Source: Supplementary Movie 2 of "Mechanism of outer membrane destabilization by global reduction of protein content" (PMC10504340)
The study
The authors work on the outer membrane of Escherichia coli. The BAM complex assembles β-barrel proteins into this membrane. One of its parts, the lipoprotein BamD, is normally essential, but an earlier study found a bamA allele (bamA E470K) that allows bamD to be deleted. The authors study the cell envelope, growth and shape of bamA E470K ∆bamD cells (called ∆bamD), with bamA E470K as the parent strain.

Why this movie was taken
It is the ∆bamD half of a pair; Supplementary Movie 1 shows the parent under the same conditions. Log-phase cells were spotted on a 1% agarose pad with fresh LB and imaged at 37 °C with a 100X objective. There is a single greyscale panel with no fluorescent marker; it looks like phase contrast (cells dark on a grey background with bright halos), though the text does not name the mode. One frame per minute, 120 frames, printed clock 0 to 119 min. Scale bar 5 µm.

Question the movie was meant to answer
How do individual ∆bamD cells grow, and what shape and appearance do they have over time?

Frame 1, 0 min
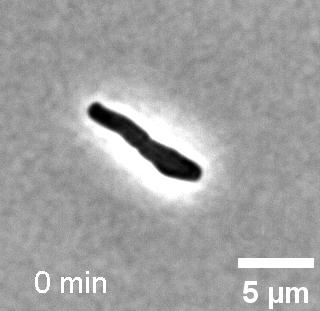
This ∆bamD cell starts as an intact but misshapen rod, built by an envelope whose outer-membrane assembly line lacks a normally essential part. In E. coli, the inner membrane, a thin peptidoglycan wall and the outer membrane must expand together. Peptidoglycan synthesis along the flanks normally keeps the rod's width even, while the divisome builds the septum at midcell. New β-barrel proteins cross the periplasm and are folded into the outer membrane by BAM, where BamA is the catalytic barrel and BamD is known to help receive substrates and coordinate the complex. Those barrels include porins and LptD, which delivers lipopolysaccharide to the surface, and the outer membrane itself helps bear mechanical load. Here BamA E470K must work without BamD, so the movie asks whether such an envelope can keep pace with growth.

The cell is about 8.5 µm long and uneven, roughly 1 µm wide in one half and bulging to about 1.7 µm in the other, so width control is probably already impaired. A shallow waist near the middle may be an early division site, or just another irregularity. The cell is uniformly phase-dark, meaning it retains dense cytoplasm and has not lysed. One frame cannot show whether it is growing.

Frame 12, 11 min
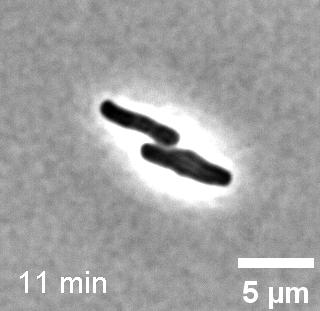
The cell elongates quickly and completes division, so this envelope can still support both growth and septation without BamD. The shallow waist was indeed the division site: it deepens steadily over the first 7 min while the two halves remain end to end. Between 7 and 9 min they abruptly slip past each other and end up overlapping side by side, still touching, each with a rounded new pole. Separation probably follows amidase cleavage of the septal peptidoglycan, with continued elongation pushing the freed ends past each other.

Combined length rises from about 8.5 to nearly 12 µm in 11 min, a roughly 25-min doubling if sustained, though forming new poles may add slightly. Each daughter inherits its half's shape: one narrow, the other still bulged. The bulge faces a different side after separation, so that daughter probably rolled about its long axis. Both stay phase-dark, so division caused no visible lysis.

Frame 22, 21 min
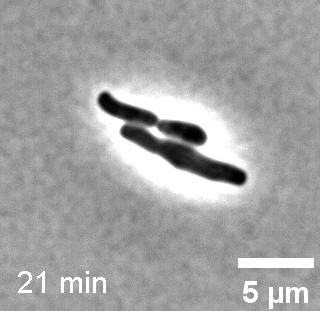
The two daughters keep elongating at similar rates but are out of step in division. Combined length rises from about 12 to 16.5 µm in 10 min, a doubling time near 21 min, so growth continues briskly without BamD.

The narrow daughter divides again only about 12 min after its birth, with constriction clear by 16 min and just a thin contact left by 21 min. It was born long (about 5.6 µm), so this is probably a catch-up division, with chromosome segregation and divisome assembly already under way at birth. Its products are unequal, about 4.3 and 3.3 µm, the shorter one stouter.

The bulged daughter reaches nearly 9 µm without a clear septum; the narrowing beside its bulge may be inherited shape. Both arms flanking the bulge lengthen while the bulge widens little, if at all, suggesting that sidewall synthesis still elongates the cell without erasing the old deformity. All cells stay phase-dark, with no lysis.

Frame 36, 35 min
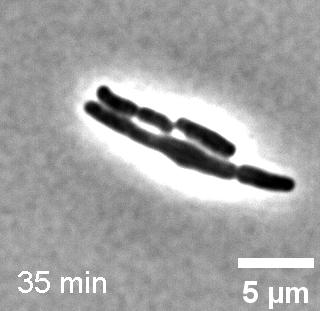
The ∆bamD lineage now builds two septa almost together, placed differently. Both notches are faint or absent at 28–30 min and deep by 35 min. The longer granddaughter of the narrow lineage divides near its middle into cells of about 3 µm each. The bulged daughter, now nearly 15 µm, instead pinches near a quarter position, marking off a regular rod of about 4 µm. Its bulge sits close to midcell yet shows no septum. Z-rings in multinucleoid filaments commonly form between nucleoids away from midcell; here the wide bulge may also be harder to constrict. The deformity stays in the remaining 11-µm portion while the end produces a near-normal rod.

Combined length reaches about 25 µm (doubling about 23 min), but the bulged daughter now elongates faster than the narrow lineage. The earlier pair still meets at a tapered contact, so final outer-membrane separation may be slow, though abutting poles could look alike. No cell lyses.

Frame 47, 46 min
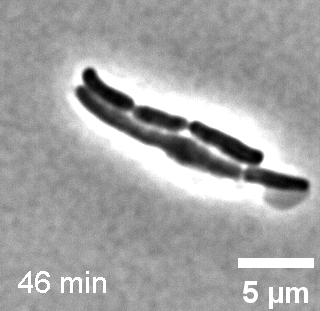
The envelope now fails in the bulged lineage. The 12.5-µm filament and its near-normal sister rod stop lengthening together at about 39–40 min, at a combined 16.5 µm. In those same minutes the filament, especially its long arm, begins a steady paling that continues to 46 min without bursting. Since its neighbours stay dark, it is probably losing cytoplasmic density, perhaps by leakage, so arrest and the first visible loss of density coincide.

The rod is still uniformly dark at 45 min. By 46 min it has abruptly raised a pale, half-moon bleb about 3 µm long on one flank, and a tiny bleb appears at the junction between the sisters. In the same minute the rod's dark body shrinks by about a tenth and lightens slightly, yet most of it stays dark. The bleb is therefore probably outer membrane pulled off the wall around an enlarged periplasm. A wall breach releasing inner membrane and dilute cytoplasm remains possible, but should dim the rod more.

The three narrow-lineage cells continue from about 10.5 to 13.5 µm combined, roughly a 30-min doubling. Relatives on the same pad thus diverge, pointing to cell-to-cell differences in envelope integrity rather than exhausted medium. The bulged lineage's earlier growth advantage was short-lived.

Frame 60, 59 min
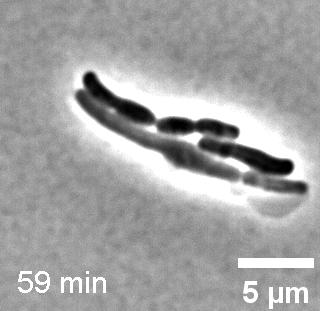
The bulged lineage goes from blebbing to loss of cell contents, while the narrow lineage keeps growing and dividing. The filament and its blebbed sister rod still do not lengthen. The rod, which began to lighten as its bleb rose, pales quickly after 52 min and is patchy by 59 min but keeps its shape, suggesting that its wall holds while its inner membrane leaks. Most of its paling follows the bleb, so outer-membrane detachment may have come first, but bleb and first lightening fall within the same minute.

The filament raises its own bleb beside the bulge at 47 min, larger at 50–51 min and gone by 52 min. In that same minute, between 51 and 52 min, the rod's bleb spreads to about 4 µm and becomes fainter. The first may have burst, or drained into the second if the sisters still share an outer membrane; the tight timing and a small bleb at their junction favour a link without proving it.

The narrow lineage grows from about 13.5 to 17.5 µm (roughly 30-min doubling). From 48 to 52 min elongation pushes its middle cell past the third cell, breaking the tapered contact left by their division at about 21 min. The middle cell then constricts deeply between 55 and 59 min, another shows a shallow waist, and the third elongates more slowly, with one end slightly paler.

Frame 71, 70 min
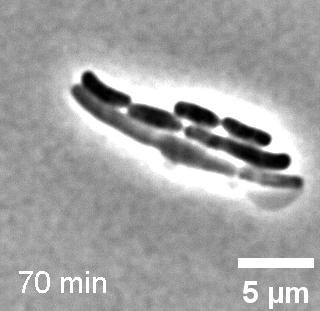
The narrow lineage passes from four growing cell bodies to clearly separate rods, while its third branch falls behind. The two leading cells finish septation into four dark, nearly regular rods of about 3–4 µm, extending from roughly 11 to 14 µm combined (about a 30-min doubling). As they lengthen, the chain bows outward at a recent junction from 63 to 68 min; between 68 and 69 min one rod slips past its neighbour. Elongation probably loads this crowded chain until a pole contact that had persisted since about 35 min gives way, though whether envelope still joined them is uncertain.

The third cell grows only from about 6.5 to 7.3 µm and shows no clear septum about 50 min after its birth. The pale half toward its newer pole lightens further, interrupted by a dark band, so it may be an early case of envelope failure. Crowding between neighbours can also pale a cell in phase contrast, but a dark rod in the same chain is not affected this way.

The pale filament and its sister rod do not grow, yet neither loses its shape, consistent with a surviving wall. The rod's bleb persists, and a small faint one appears beside the filament's bulge.

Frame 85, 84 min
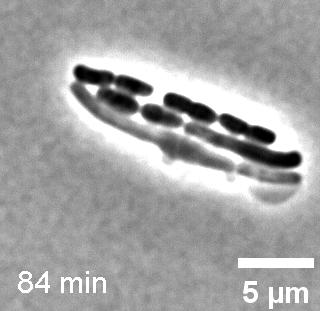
All four healthy rods start another round of division, so BAM without BamD still supports septation in this lineage. One rod's waist, clear at 75 min, becomes a full separation by about 82 min, giving two cells of about 2.9 µm. Its neighbour pinches deeply by 84 min, and the other two carry one deep and one shallower waist. Between 77 and 79 min, elongation pushes the first two rods past each other.

Total length rises from about 14 to 19 µm (roughly 31-min doubling), unevenly: the separating rod and its neighbour gain about half their length, the other two only about a tenth to a fifth. The slower pair nevertheless constricts, marking out compartments near 2 µm, but neither has separated, so a visible waist there does not yet mean a completed septum. Local crowding or differing envelope condition could explain their slower elongation.

The third cell reaches only about 8 µm, unseptated, and its pale end lightens further. The failed filament's arms look thinner and its small bleb grows slightly, while the failed rod fades further and its large bleb narrows from about 3.8 to 3.5 µm, suggesting slow loss of bleb contents or membrane.

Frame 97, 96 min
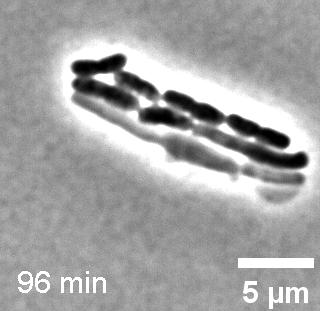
The healthy cells keep building envelope, but growth and division fall out of step between neighbours. Combined length of the narrow-lineage cells, excluding the failing third cell, rises from about 19 to 24 µm (roughly 34-min doubling). The two recently divided pairs lengthen by nearly 40%, while the pair with waists gains only about 15%. Those waists persist without clear separation after 12 min, so both elongation and constriction are slow there, perhaps because septal wall synthesis or outer-membrane invagination completes late.

The end cell of the upper chain pivots past its sister between 92 and 94 min and kinks near midcell, probably at a new, flexible division site.

The third cell stays at about 8 µm, and its end pales beyond what crowding alone did to enclosed parent cells. Arrest also preceded blebbing in the bulged lineage, so this may be another envelope failure. A growing neighbour pushes the dead filament's arm straighter, suggesting that its remaining wall is coherent but bendable. The failed rod's bleb shrinks to about 3 µm.

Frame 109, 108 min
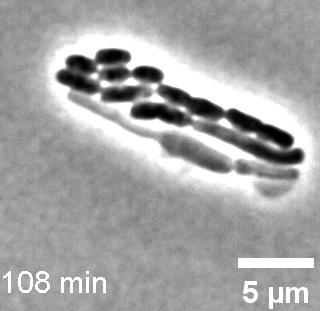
The growing part of the ∆bamD lineage completes three divisions within a few minutes while its elongation slows. At the end away from the failing third cell, three waisted rods separate at about 100–104 min, so their divisomes finish septation without BamD. Four of the daughters are only about 2.0–2.4 µm long, shorter than earlier newborns. The freed cells slide into a side-by-side cluster, the kinked pair giving way at its midcell junction, which confirms that the kink was a division site.

Combined length rises from about 24 to 29 µm, a roughly 45-min doubling. Cells dividing at a shorter length fits slower growth, but local nutrient depletion and accumulating envelope damage could each explain it.

One new daughter shows a pale end at the pole left by its parent's own birth division at about 82 min. A grey zone already fills its contact with the next rod by about 101–103 min; the contact breaks at 103–104 min and the pale end, about 1 µm long, swings free as the cell slips past. This may be early polar envelope failure, as in the arrested third cell, still about 8 µm, or envelope stretched at a pole contact that was slow to part. The dead filament's arm fades, and the small bleb at its junction disappears by 104 min.

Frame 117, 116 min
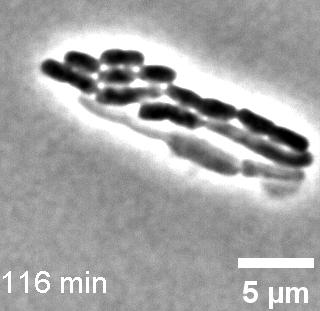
Growth in the ∆bamD lineage is now strongly uneven, and damage spreads within the growing cluster. Combined length, excluding the third cell, rises from about 29 to 33 µm (roughly 43-min doubling). Two rods at the free end gain about a quarter to a third in 8 min, whereas the three waisted rods nearer the third cell gain only about 5% and do not separate. Such different rates within micrometres make uniform nutrient depletion a weak explanation; inherited envelope damage or local crowding fits better.

In the daughter with the pale end, the pale zone roughly doubles to about 1.6 µm and stays narrow, while the dark body barely lengthens. Cytoplasm may be retracting from an enlarged polar periplasm, or part of the cell may be losing density. A short neighbour also looks paler at both ends, though halos between packed cells could contribute.

The third cell stays near 8 µm. The dead filament's arm thins and curves, and the rod's bleb shrinks slightly, still without bursting.

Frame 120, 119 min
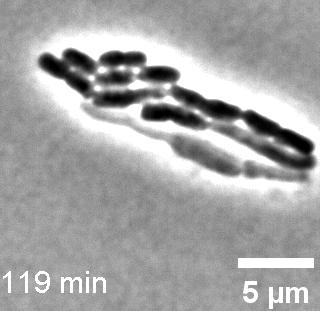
The bleb on the failed rod finally bursts, about 70 min after it formed. It had slowly narrowed over the last hour but is still a filled half-moon about 2.6 µm wide at 117 min; by 118 min only a faint remnant is left, so its membrane probably ruptured and emptied within a minute. The rod lightens only slightly toward its far end and keeps its length of about 4 µm. It had already lost most of its density long before, so the bleb probably no longer held back much of the cell's contents. The surviving rod shape fits a bleb of detached outer membrane lying outside a wall that still holds.

Septation continues in the healthy cluster: the end rod's waist deepens and kinks, and a nearby rod gains a clearer waist. The waisted rods beside the third cell remain joined, and the pale ends persist.

Across the movie, ∆bamD cells can grow and divide repeatedly, but some relatives fail at different times, through arrest, blebbing or paling, and the remains persist as ghosts.

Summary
The ∆bamD cell must keep three layers (inner membrane, peptidoglycan wall, outer membrane) expanding together while BamA E470K inserts outer-membrane barrels without BamD. It partly succeeds. The founder, about 8.5 µm long, with one bulged half, divided by 7–9 min, and total length initially doubled in about 21–25 min. The narrow daughter's lineage divided repeatedly into mostly regular rods, but its doubling slowed to about 30 min by midmovie and about 45 min after 96 min. The bulged daughter grew to nearly 15 µm and pinched off a rod at 35 min. Both products stopped lengthening at about 39–40 min, just as the filament began to pale; the rod blebbed by 46 min and the filament by 47 min, and both paled without regrowth. The rod's large bleb shrank slowly and emptied at 117–118 min. Within the narrow lineage, a third cell slowed by 59 min, stalled near 8 µm by 84 min, and became progressively paler in the half toward its newer pole. Another daughter showed a pale end by about 104 min. The failed cells kept recognisable outlines, so their walls probably survived.

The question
∆bamD cells grow and divide, but unevenly, and some fail. Their shapes range from regular rods to a bulged filament, and their appearance from uniformly dark to pale-ended, blebbed or ghost-like. The movie answers this clearly for one microcolony: 0 min shows the misshapen founder, 35 min division and filamentation, 46 and 70 min blebbing and paling beside healthy rods, and 96–119 min continued division with new damage. In the companion parent movie a regular 4.6-µm founder grows with a steady area doubling of about 26 min over 80 min, and no bleb or ghost is seen. That contrast fits envelope failure caused by losing BamD, but each movie follows essentially one founder, so failure rates cannot be estimated and a cause cannot be proved without more cells.

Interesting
1. In the bulged pair, growth arrest and paling of the filament began together, about 6 min before any bleb. Loss of cytoplasmic density or energy may therefore come before the outer membrane visibly detaches. The timing is clear for the filament; its sister rod did not pale visibly until its bleb rose, and the cause is unknown. Membrane-potential dyes and envelope-stress reporters, imaged together, would test this.

2. Pale zones appear at cell ends. The third cell's lies at the pole made by its division at about 21 min, and the later daughter's at a pole made at about 82 min. New poles may be weak points, or cytoplasm may retract there from an enlarged periplasm; in another E. coli envelope mutant, ∆mlaE ∆nlpI, electron microscopy found plasmolysis at the cell tips (PMC8386018). Enclosed parent cells also look somewhat paler, so crowding contributes, though less than the paling here. I am moderately sure of the location, not the mechanism. Cytoplasmic and periplasmic fluorescent proteins with membrane dyes would separate these.

3. The bulged filament and its sister stopped together, soon after constriction, and at 51–52 min the filament's bleb vanished in the same minute that the rod's bleb spread. The sisters may have shared an outer membrane. Later the filament's arm thinned and paled far more than its bulge, so a barrier may divide arm from bulge. Both are guesses; common inherited damage could explain the shared arrest. Photobleaching in each compartment, or cryo-electron tomography of junctions, would test them.

